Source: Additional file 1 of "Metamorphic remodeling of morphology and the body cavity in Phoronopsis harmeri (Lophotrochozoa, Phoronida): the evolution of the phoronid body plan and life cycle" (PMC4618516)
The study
The authors collected competent larvae of this marine phoronid from plankton in Vostok Bay, Sea of Japan, and followed external form and body cavities through metamorphosis with light, electron and confocal microscopy.

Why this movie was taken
It shows a typical living juvenile about 4 h after metamorphosis began, alongside the fixed material. Single view, apparently the whole animal through a binocular light microscope; no stain or treatment is mentioned, so colours are natural. The integument is transparent, the stomach is yellow and erythrocytes are red. The paper divides the juvenile into a tentacle-bearing end (lophophore), anterior and posterior trunk parts and a terminal ampulla; a bulge left from the larval trunk lies on the anal side. From the paper's figures, the tentacles should be at lower left and the ampulla at upper right in the first frame. Described as real-time; no clock or scale bar, and the frame interval is not stated.

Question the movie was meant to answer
How do the body and its parts, including the terminal ampulla, behave in a living juvenile, and what can be seen inside?

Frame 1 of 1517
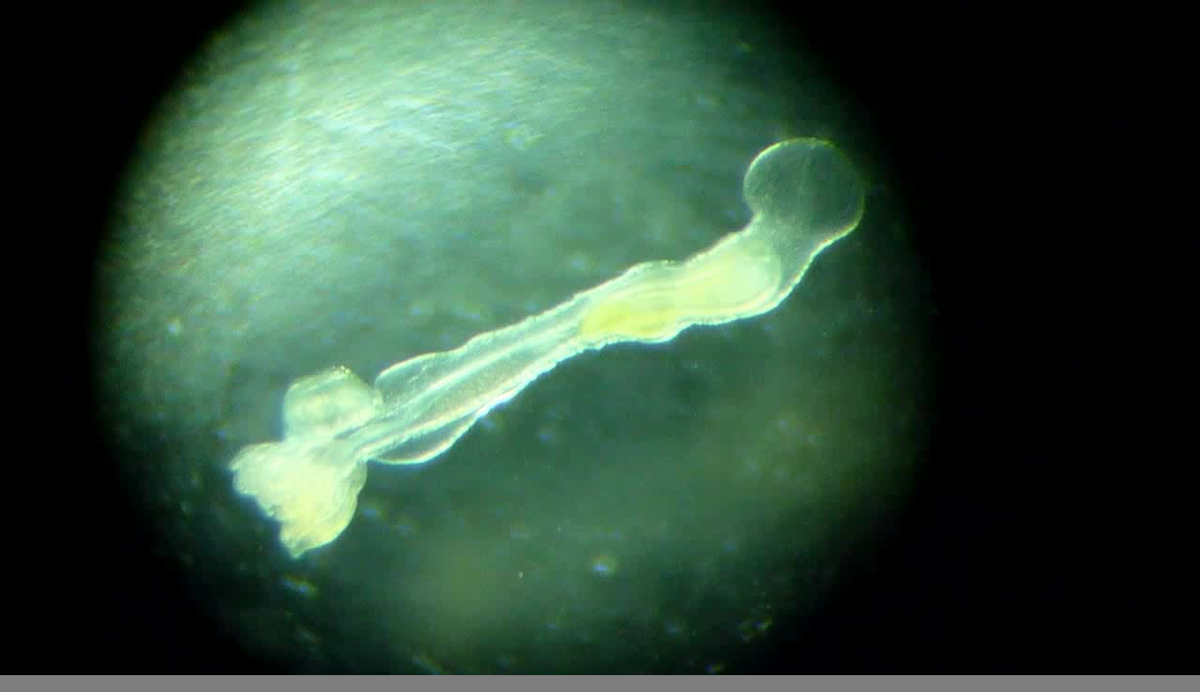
This is a juvenile phoronid about 4 h into one of the fastest body rebuilds known in marine larvae. In this species the metasomal sac turns inside out in about 3 min to form the new trunk, and its muscles become the trunk's body-wall muscles (PMC3658900); the gut is pulled into a U, which brings the anus close to the mouth. Such a trunk can work as a hydrostat: circular and longitudinal muscles squeeze coelomic fluid, so narrowing one region lengthens it or inflates another. In adults the swollen ampulla is thought to help with burrowing and anchoring in the tube. The film asks how these parts behave in a juvenile this new.

Here the animal is extended, with its tentacles bunched at the lophophore. The rounded lobe beside them is probably the remnant of the larval trunk, which would mark the anal side. In the anterior trunk, the transparent body wall stands away from slender lengthwise strands, probably gut limbs with vessels, so a fluid-filled coelom already surrounds the viscera. A faint, granular reddish patch lies along the strand farther from the anal side and may be blood, although single erythrocytes cannot be made out. The pigmented stomach lies in the posterior trunk. Beyond it, the ampulla is a thin-walled balloon behind a narrower neck, suggesting that fluid pressure is distending it. One frame cannot show whether fluid or muscle is moving.

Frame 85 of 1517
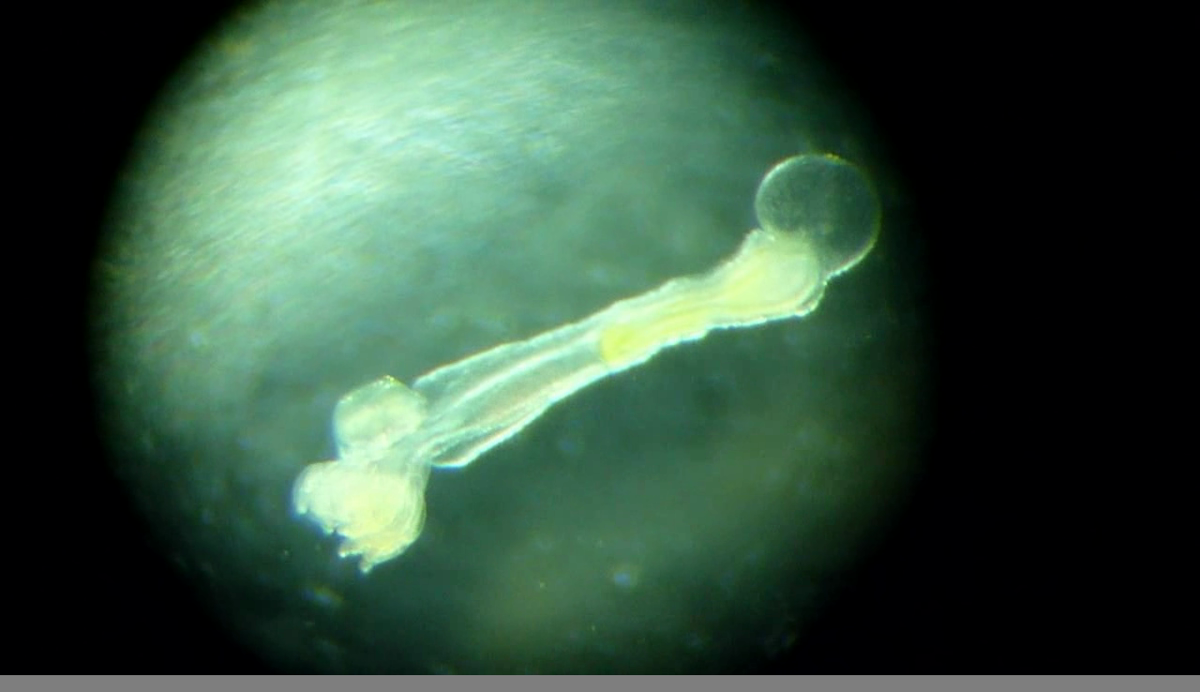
The juvenile is shortening gradually, mostly by drawing its lophophore toward the stomach. Relative to specks in the water, which drift with the whole field, the front of the stomach and the far edge of the ampulla barely move, while the tentacles and larval-trunk lobe come closer, cutting the distance from lobe to stomach by about an eighth. Longitudinal muscles in the anterior trunk are probably contracting, and the loose, bulging body wall there becomes straighter and more angular.

At the other end, the rear of the gut region advances into the former neck, and the ampulla changes from a tapering balloon to a nearly round one with a sharp constriction at its base. Displaced coelomic fluid could be rounding it, but its width hardly changes, so local contraction around the neck, or a slight turn of the animal, could explain much of this.

The short tentacle tips are now more distinct, perhaps from slight spreading or tilting. The granular reddish patch along the anterior trunk strand persists in place, which favours blood held in a vessel, though no individual cells or flow can be resolved.

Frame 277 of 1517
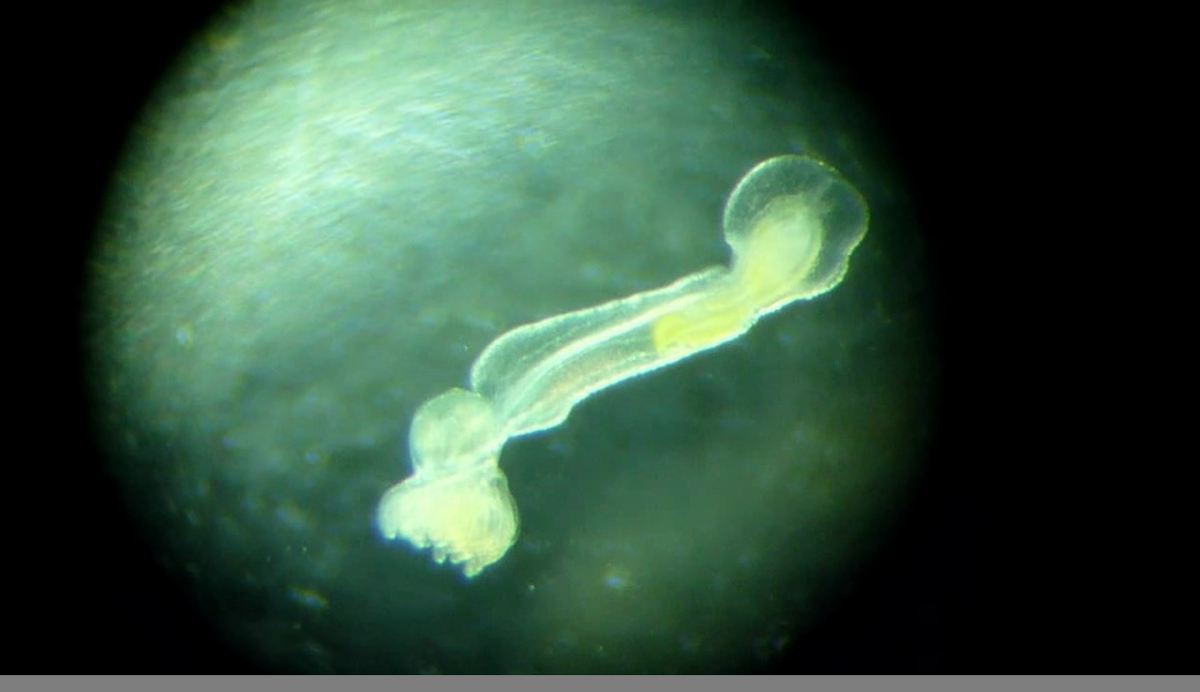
The juvenile keeps shortening, and its gut now slides backward inside the body instead of staying put. The stomach's front edge shifts toward the ampulla, whose far end hardly moves, and the rear of the gut, at the ampulla's base before, now lies well within its transparent wall. Longitudinal muscles are probably shortening the trunk around loosely held viscera. The ampulla changes outline and is perhaps slightly wider, so it seems to accommodate the gut without visibly losing volume, though some overlap could be the viewing angle.

In the anterior trunk, the wall balloons away from the gut strands into shoulders behind a narrow junction with the lophophore, as expected if coelomic fluid is squeezed into a shorter, wider space. Late in the interval, the lophophore swings quickly away from the anal side: the opposite wall puckers and the anal-side shoulder bulges, suggesting one-sided muscle contraction. The reddish tinge stays beside a gut strand, which favours blood in a vessel, but flow is not resolved.

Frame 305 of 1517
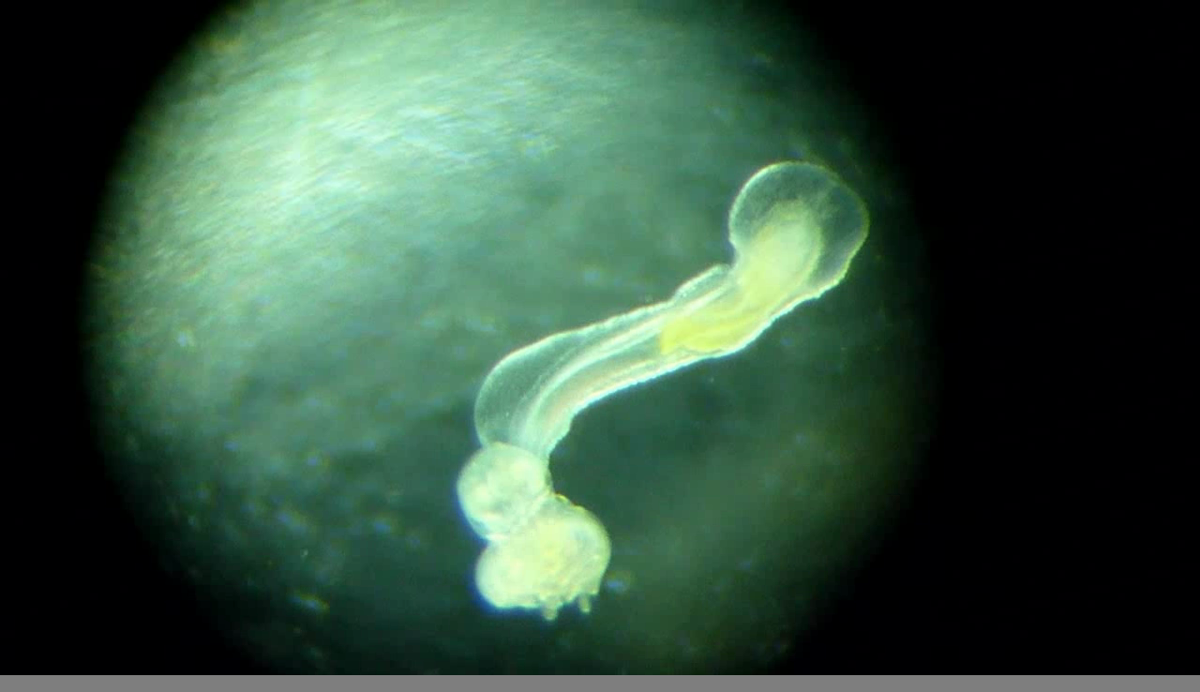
The juvenile is now bending rather than simply shortening. Its lophophore keeps swinging away from the anal side, while the stomach and ampulla hardly change place. The movement is smooth and in one direction, favouring sustained muscle contraction over a passive wobble. Longitudinal muscles along the inner side of the anterior trunk are probably contracting: the loose fold there flattens into a tight, finely scalloped curve, while the anal-side wall stays arched out over a clear coelomic space. Fluid that cannot be compressed would let one-sided shortening bend the trunk in this way.

The gut strands curve with the trunk and hug the inner wall. A second flexion occurs between the presumed larval-trunk lobe and the tentacle crown, which tilts further, so the lophophore can apparently move somewhat independently. Fewer tentacle tips show, probably because the crown has turned. The ampulla keeps its size, so this movement needs no obvious fluid transfer into it, though a small new fold forms in the anal-side wall near its neck.

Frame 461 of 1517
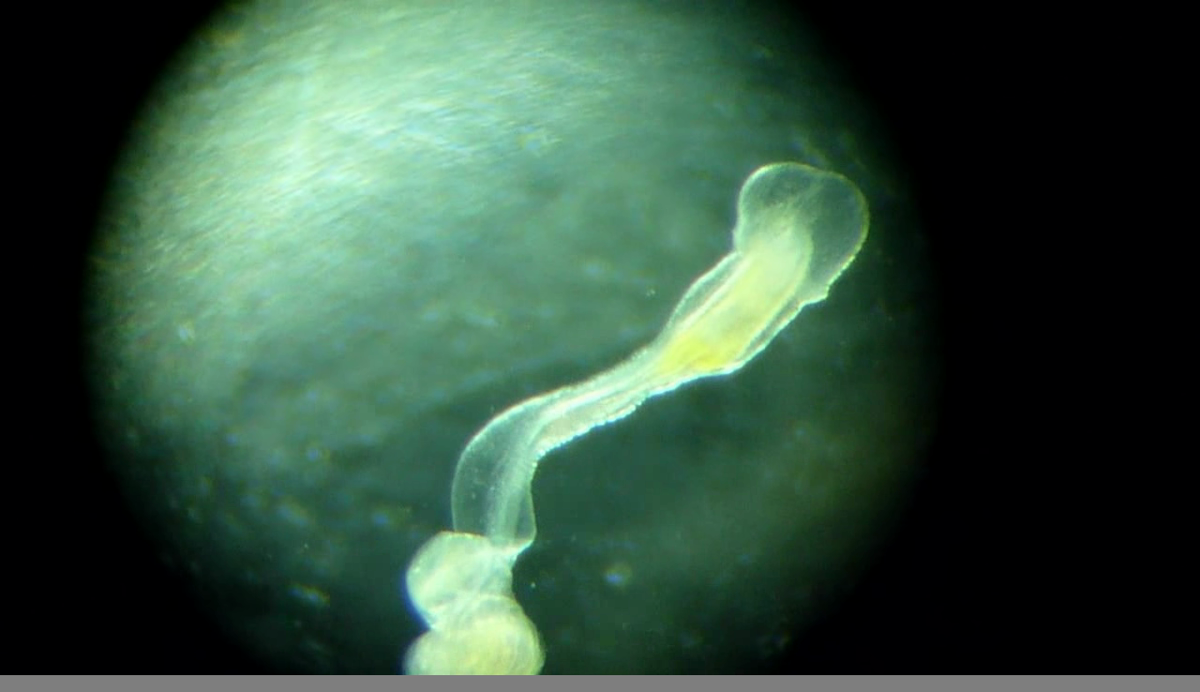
The juvenile first finishes its bend, then reverses it and re-extends. The lophophore curls further until its crown faces back toward the trunk, pauses there, then swings out and away until the tentacles leave the field. The longitudinal muscles on the inner side have probably relaxed.

Relaxation alone would not explain the new length. As the lophophore advances, the trunk just ahead of the stomach thins to a slender waist, which fits circular muscles squeezing the coelom and driving fluid forward. The anterior end stays inflated, and a second clear pocket swells on the formerly compressed inner side behind the lophophore, so the gut strands no longer hug that wall. The finely crenated inner wall suggests slack still being taken up.

The stomach's front slips rearward during the bend and forward again during re-extension, about a quarter as far as the lophophore travels, so extension is mainly anterior. The ampulla keeps its width but becomes indented, while the anal-side fold near its neck spreads into a fluid space along the stomach. An orange-red patch appears within a few frames at the stomach's front near peak bend, continuous at first with the reddish strand of the anterior trunk, and fades as the animal re-extends. Blood displaced by the bend could pool there, but a pigmented fold of stomach turned into view could look similar; flow remains unresolved.

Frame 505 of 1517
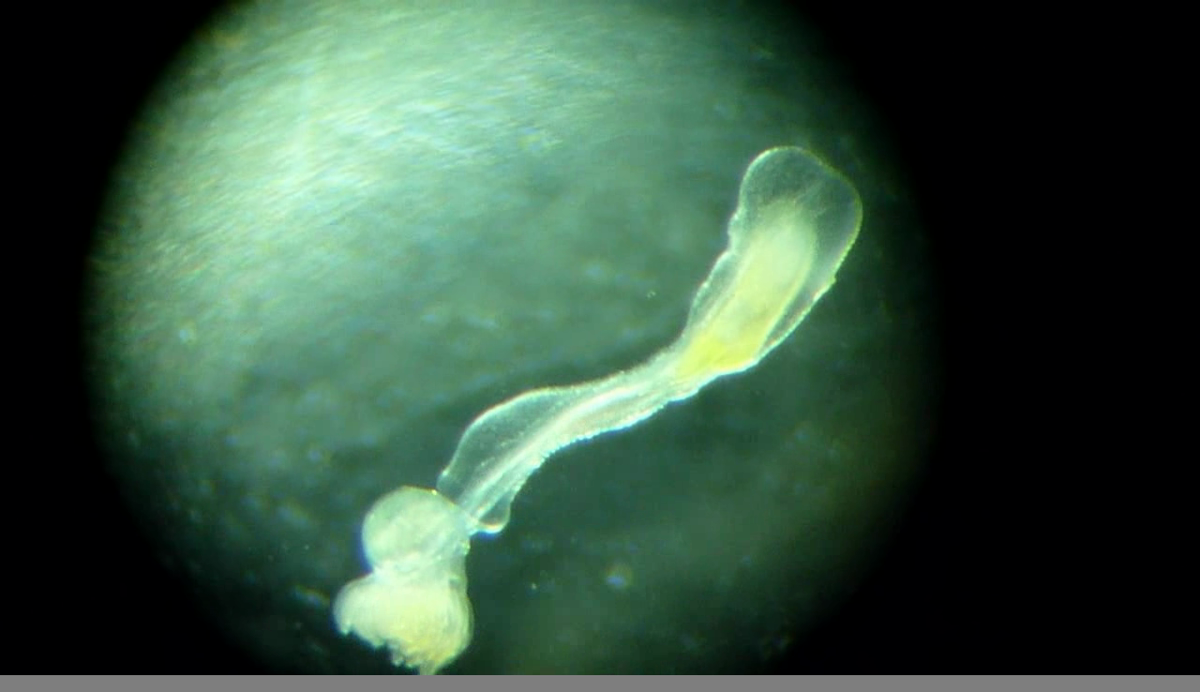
The juvenile straightens its anterior trunk, mostly redirecting its body rather than lengthening it. The lophophore drifts slowly toward the anal side, then swings faster late in the interval, bringing the tentacles back into view as a short fringe. Its path along the trunk to the stomach does not clearly lengthen, so the re-extension seen earlier has largely stopped. Anal-side longitudinal muscles are probably contracting while the opposite side slackens.

The coelom changes shape with the swing. The wall narrows just behind the lophophore, the inner-side pocket shrinks to a small bulb, and the anal-side wall bulges farther back. Local contraction could be pushing fluid rearward, although rotation may add to this. The gut strands straighten and cross the clear space, so they are flexible and not tied closely to the wall.

The ampulla loses its indentation and becomes slightly longer and narrower, merging more smoothly with the posterior trunk. Its wall is therefore probably adjusting too, without clear evidence of a volume change. Blood flow remains unresolved.

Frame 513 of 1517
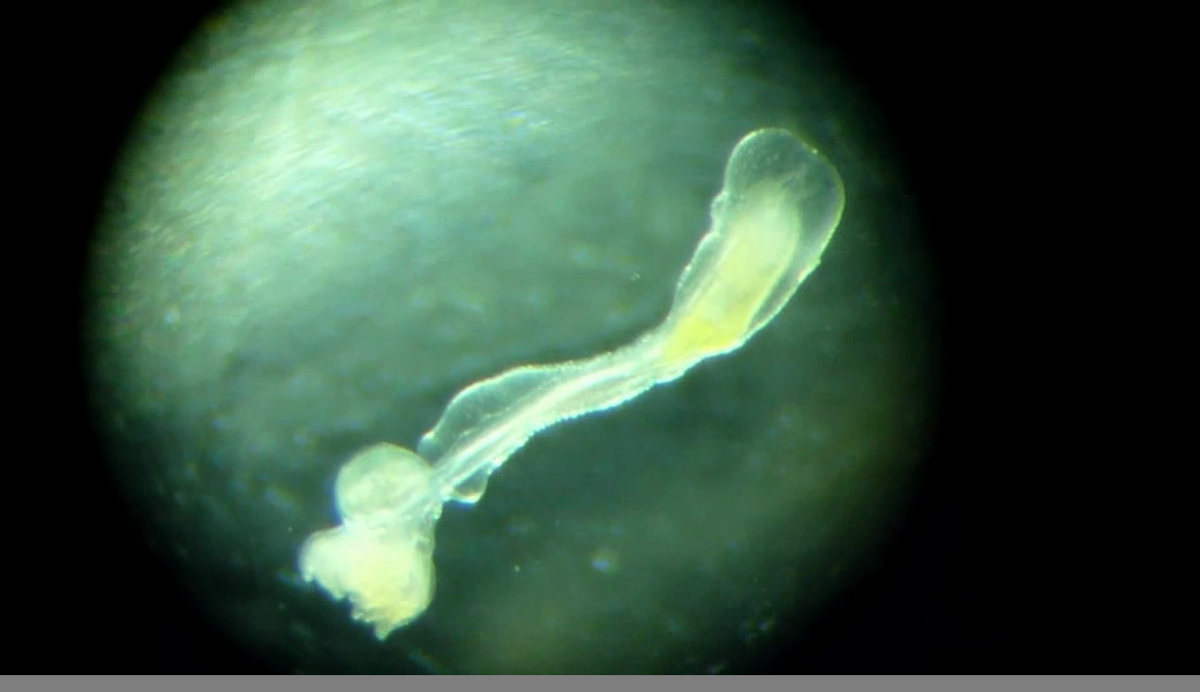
The juvenile keeps swinging its lophophore toward the anal side, pivoting at the front of the trunk. The whole field shifts abruptly partway through, but against specks in the water the stomach and ampulla stay put, while the tentacle crown and larval-trunk lobe move together. The trunk between lophophore and stomach keeps about the same length, so this is steering, probably by anal-side longitudinal muscles, without measurable elongation.

A small knob at the front of the anal-side wall becomes more distinct, as expected where the shortening side is pinched into a fold. The coelomic space behind it stays inflated, and the small bulb opposite persists but turns more angular, so there is no sign of large-scale fluid transfer. The opposite wall remains finely crenated although it lies on the side being lengthened, suggesting it still has slack to give.

The ampulla keeps its width, with only a slightly sharper nick near its neck. Blood flow is not resolved.

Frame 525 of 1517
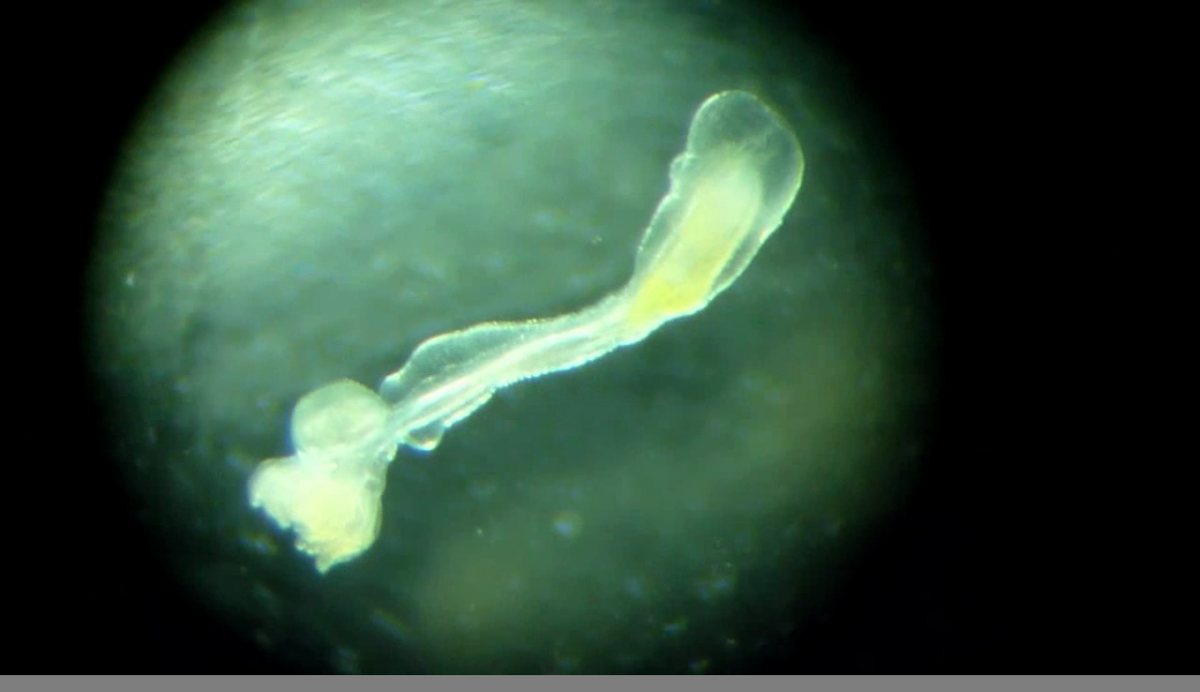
The juvenile continues the same steering movement, carrying its lophophore and larval-trunk lobe farther toward the anal side. The whole field shifts again, but against specks in the water the stomach and ampulla hold their place while the anterior end swings steadily, with no pause or reversal. The distance from stomach to lophophore hardly changes, so sustained shortening of anal-side longitudinal muscles, with the opposite side yielding, still explains this better than whole-trunk elongation.

The front of the trunk fits that reading: the small anal-side knob becomes fuller and rounder next to the larval-trunk lobe, probably as wall and a little coelomic fluid are gathered into the fold. The bulb opposite becomes slightly shallower and rounder, which could reflect local fluid displacement or slack being drawn out, though a slight roll of the body could do the same. The gut strands run almost straight through the bend, and the ampulla shows no clear change, so the posterior end appears not to take part. No blood flow can be resolved.

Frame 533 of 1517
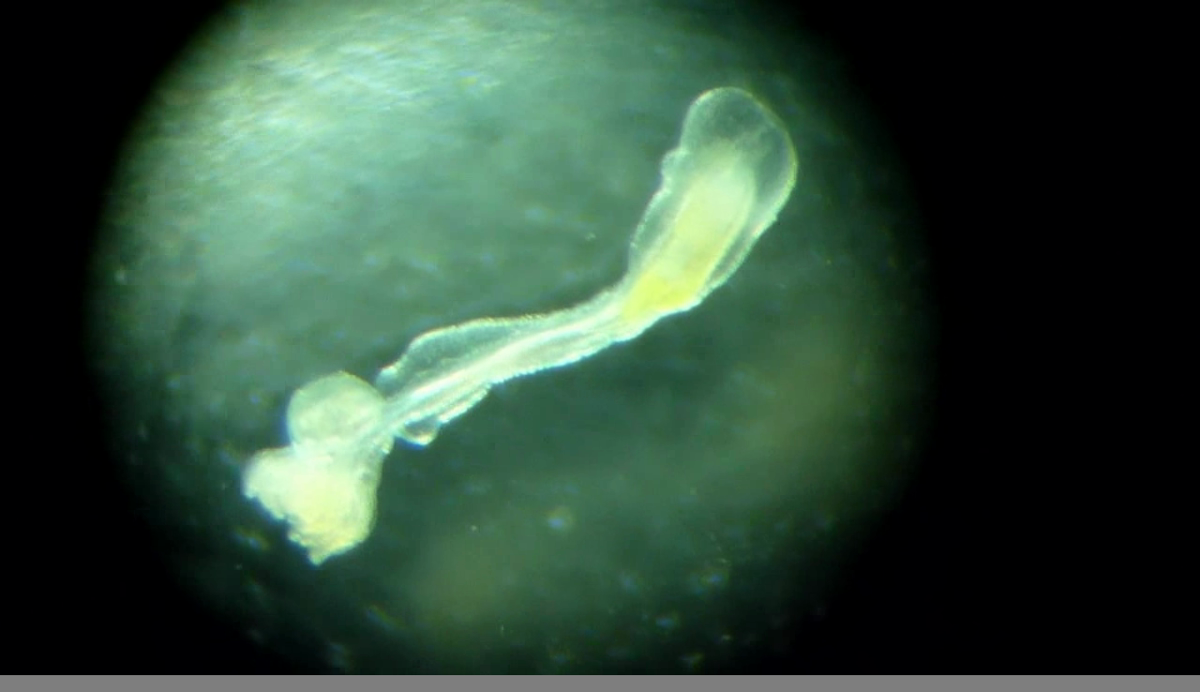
The juvenile makes only a small further turn of its front end toward the anal side. Against specks in the water, which drift slightly with the whole field, the tentacle crown and larval-trunk lobe move a little farther in that direction together, while the stomach and ampulla stay almost in place. The trunk between stomach and lophophore keeps its length. This fits continued, mild shortening of the anal-side longitudinal muscles, probably near the front of the trunk, rather than a new extension.

The bulb on the opposite side becomes slightly more angular and skewed, probably because its wall is being drawn with the turning lophophore, though a small body roll could look the same. The anal-side coelom remains inflated, the gut strands keep their nearly straight course, and the ampulla does not visibly swell or narrow. The animal therefore makes this adjustment without detectable large-scale fluid transfer. Blood flow remains unresolved.

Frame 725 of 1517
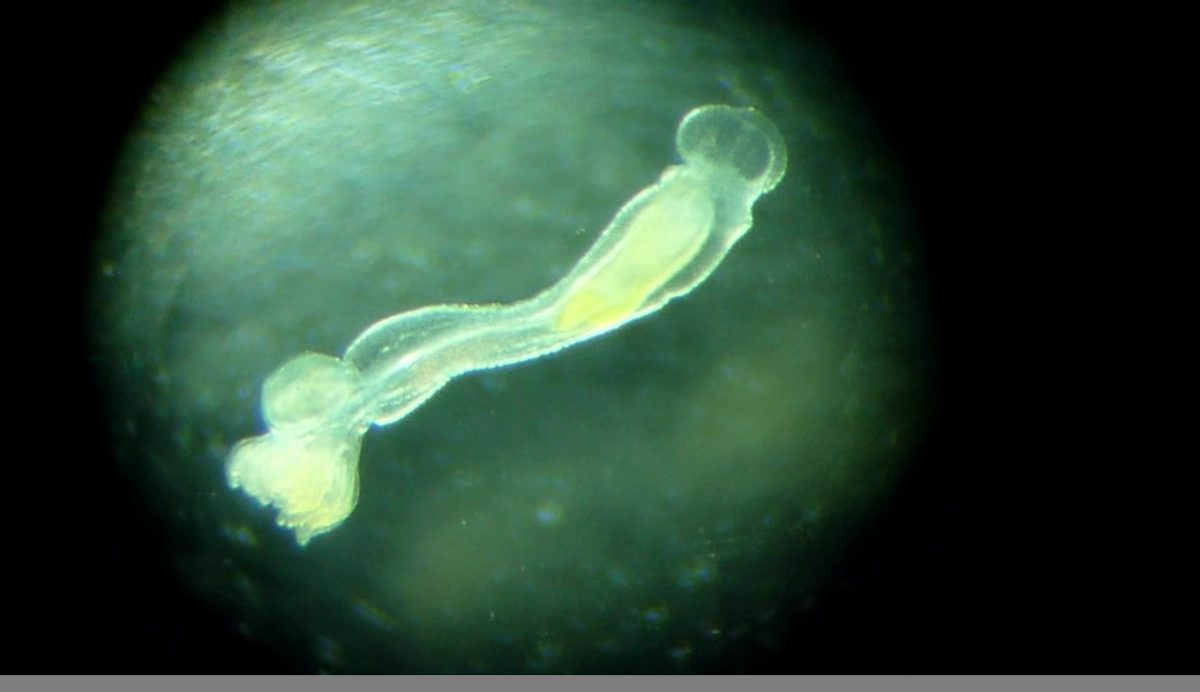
The juvenile shifts its activity to the posterior end, pinching off its ampulla while the gut slides forward, the reverse of its earlier backward slide. Against specks in the water the lophophore completes its swing toward the anal side, rests, then swings back by a similar small amount, about a third of the lobe's width each way, so its net displacement hides two opposite steering movements. Meanwhile both ends of the stomach advance. Its rear leaves the ampulla, where a neck forms and tightens gradually, with small wall folds on the side away from the anus. The ampulla becomes a short, clear, rounded bulb. Circular muscles at its base are probably contracting, pushing gut and some coelomic fluid forward. Its outline becomes double along the tip and then along the side away from the anus, so its wall is probably folding over or its end tilting along the line of sight. The bulb may therefore look shorter than it is, and need not be taut.

The distance from lobe to stomach falls by about a seventh and the anterior trunk grows fuller: the anal-side knob merges into a smooth arch, the opposite bulb flattens into the wall, and the gut strands spread apart. This fits forward-driven fluid, though longitudinal contraction there could also widen the trunk and pull the stomach forward. The reddish streak grows clearer along the strands, probably blood in a vessel, but filling cannot be separated from a change in viewing angle.

